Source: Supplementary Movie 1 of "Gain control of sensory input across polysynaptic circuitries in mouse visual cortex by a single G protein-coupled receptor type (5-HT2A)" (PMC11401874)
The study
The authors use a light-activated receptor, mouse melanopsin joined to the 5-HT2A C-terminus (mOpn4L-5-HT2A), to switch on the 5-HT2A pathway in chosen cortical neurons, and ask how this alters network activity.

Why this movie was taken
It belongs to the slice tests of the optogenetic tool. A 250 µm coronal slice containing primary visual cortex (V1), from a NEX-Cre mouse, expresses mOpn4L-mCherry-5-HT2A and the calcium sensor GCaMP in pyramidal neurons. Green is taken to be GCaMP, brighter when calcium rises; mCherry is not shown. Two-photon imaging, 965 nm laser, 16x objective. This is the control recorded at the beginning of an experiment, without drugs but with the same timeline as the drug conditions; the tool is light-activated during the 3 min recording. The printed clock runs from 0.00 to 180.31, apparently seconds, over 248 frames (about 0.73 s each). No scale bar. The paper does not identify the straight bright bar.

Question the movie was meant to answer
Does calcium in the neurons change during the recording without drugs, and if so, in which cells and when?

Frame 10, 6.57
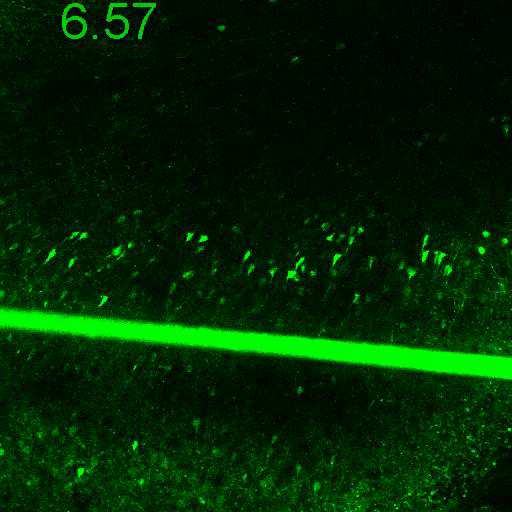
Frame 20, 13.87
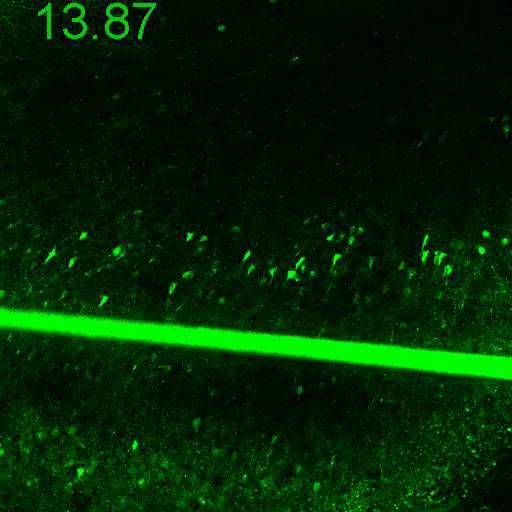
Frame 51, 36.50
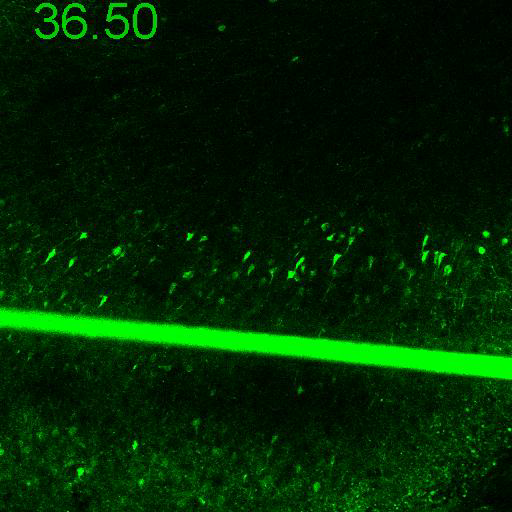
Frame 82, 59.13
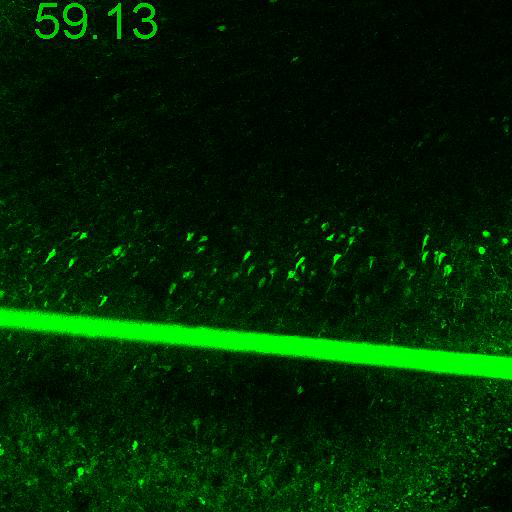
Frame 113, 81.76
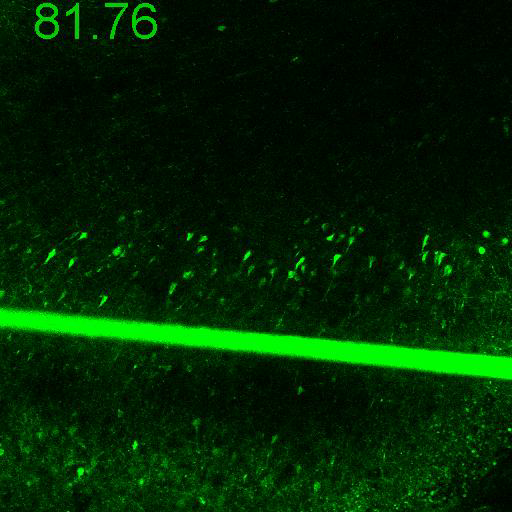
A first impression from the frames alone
The wave ends and does not return although stimulation is said to continue. Seen: most wave cells are near baseline by about 14 s, and no comparable shared rise follows in the remaining 166 s. Established: melanopsin signalling in other cells can be long-lasting, and Gq activation can suppress potassium currents and keep cells excitable. Inference: a one-shot response suggests rapid limiting of the pathway, for example by desensitisation routed through the 5-HT2A C-terminus, emptying of IP3-sensitive stores, or calcium-activated potassium current. The level where it stops, receptor, store or membrane, would decide whether the later sparse activity is still receptor-driven. The light protocol is not visible, so a short or pulsed stimulus would explain it more simply.

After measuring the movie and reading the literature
Light-triggered calcium wave fades and does not return
In one brain-slice recording, 21 of 389 tracked bright spots light up within about ten seconds of the start, most fade within seconds, and no later group start above chance was found; why it ends was not tested here, and an earlier paper on a near-identical tool already reports brief responses.

First, what is missing: nothing in these files tests why the wave ends. There are no paired light onsets, light power, mutants, blockers of endocytosis, stores or SK channels, or matched cells across conditions. I therefore keep the observation and leave its mechanism open.

Seen: 21 of 389 tracked spots start within frames 3-14, with up to 19 starts in 5.8 s against a shuffled 99.9% maximum of 12. By 12-18 s, 14 of 17 wave spots keep less than 40% of their rise; three keep more than 60%. Twelve hand-picked clear cells fall from +81% to about +9% at 13.9 s and stay below +11% from frame 31 on. The largest later cluster is 6 starts, within chance. A pasted wave is found at full and mostly at half size, but not at 30%.

Against: 6 of 21 early cells fire again, one near full size. Band brightness rises near frames 172 and 227 exceed the opening wave in the deep-band mean. At frame 172 all bands rise, so I read it as diffuse, but neuropil activity is not excluded. 'Does not return' is not general: of three movies with the wave, two have a later shared burst above the 99.9% null, Control_End (14 starts) and TTX+CNQX (12). These bursts partly involve other cells and are not shown to be the same wave.

The wave is present in 3 of 3 movies without U73122 and 0 of 2 with it. This fits Gq/PLC signalling, though each drug condition is one movie from another field, and some light-activated cells remain under U73122 in Extended Data Fig. 1c. Methods imply continuous 965 nm scanning, so I infer that the response adapts under continuing light; 'blue light' in the caption leaves doubt.

The 5-HT2A tail is a reasonable candidate. In the predecessor CaMello-5HT2A, opened in full-text passages, it makes calcium responses decline or transient, and Dynasore prevents the decline. HEK cells with the present construct type nevertheless keep about 60% at 250 s. Spike adaptation or inhibition, store emptying and an early-only light remain possible; slice-to-slice variation in decay is large (medians 1.5, 3.65 and 4.7 s).

The paper plots the early peak and fall (Fig. 1h, Extended Data Fig. 1a) and builds a 20 s rule on it, without discussing its end. The finding is real, ordinary and largely known.

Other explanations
(1) Spike burst at light onset ended by adaptation, inhibition or SK current: 30%. For: median half-fall is 1.5 s here and 4.7 s in TTX+CNQX. Against: drug-free Control_End has median 3.65 s and several cells at 20-50 s, so slices alone differ this much; SK-type inhibition by 5-HT is rare and about 0.7 s long. No spikes recorded. (2) Store emptying: 15%, untested. Against lasting emptying: in TTX+CNQX cell (77,134) reaches 201 early and 206 at 142 s; this is one cell, and the source of its late calcium is unknown. (3) Light early only or pulsed: 10%. Against: Methods. For: the Fig. 1 caption says 'blue light', and no power or pulse protocol was found. (4) Melanopsin driven back by the imaging wavelength: 3%; 900-1000 nm gives sustained activation, 1100-1200 nm deactivation. (5) Motion, bleaching or display artefact as source of the wave: under 2%. Remainder: unknown or mixed.

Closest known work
Nearest: PMC6376006 (opened), predecessor tool CaMello-5HT2A. Same: melanopsin plus 5-HT2A C-terminus, cortical neurons, PLC-dependent calcium. In HEK the response falls to about 50% during light, and Dynasore blocks the fall; in rat visual cortex cultures responses are transient; repeated and long stimulation lowers responses by 30%, recovered after 30 min and not seen without the tail. Differs: one-photon light, organotypic rat tissue, GCaMP fused to the tool. Left as new: only the cell counts and timing in this acute-slice movie, and the late shared bursts in two other movies. Also opened: PMC11974792, two-photon melanopsin without the tail, sustained in HEK; PMC9701604, melanopsin's own C-terminal phosphorylation sites; PMC5778113, 5-HT excitation of L5 neurons, little SK inhibition; PMC8975936, hOPN5; PMC12831606, imaging laser and C1V1.

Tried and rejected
Band means as a wave detector: too blunt, and they show larger late rises than the wave. Running-baseline counts: first-frame decay appears as activity in TTX+CNQX and U73122+TTX+CNQX, so starts were re-measured against preceding frames. That the TTX+CNQX 142 s burst is the same wave returning: not kept. Six of its 10 cells were early responders against 0.3 expected, but the expected value ignores that both groups lie in one corner; four of the nine traces plotted, (106,173), (94,224), (77,176), (92,194), were silent or weak early, and onset is nearly simultaneous. In Control_End only 2 of 14 burst cells near frame 71 were early responders, 0.9 expected. Motion as cause of the 142 s burst: rejected, shift 0-0.05 px. Pairing start and end of one slice: fields differ. A pasted-wave control in the U73122 movies was not run, to stay within the call limit.

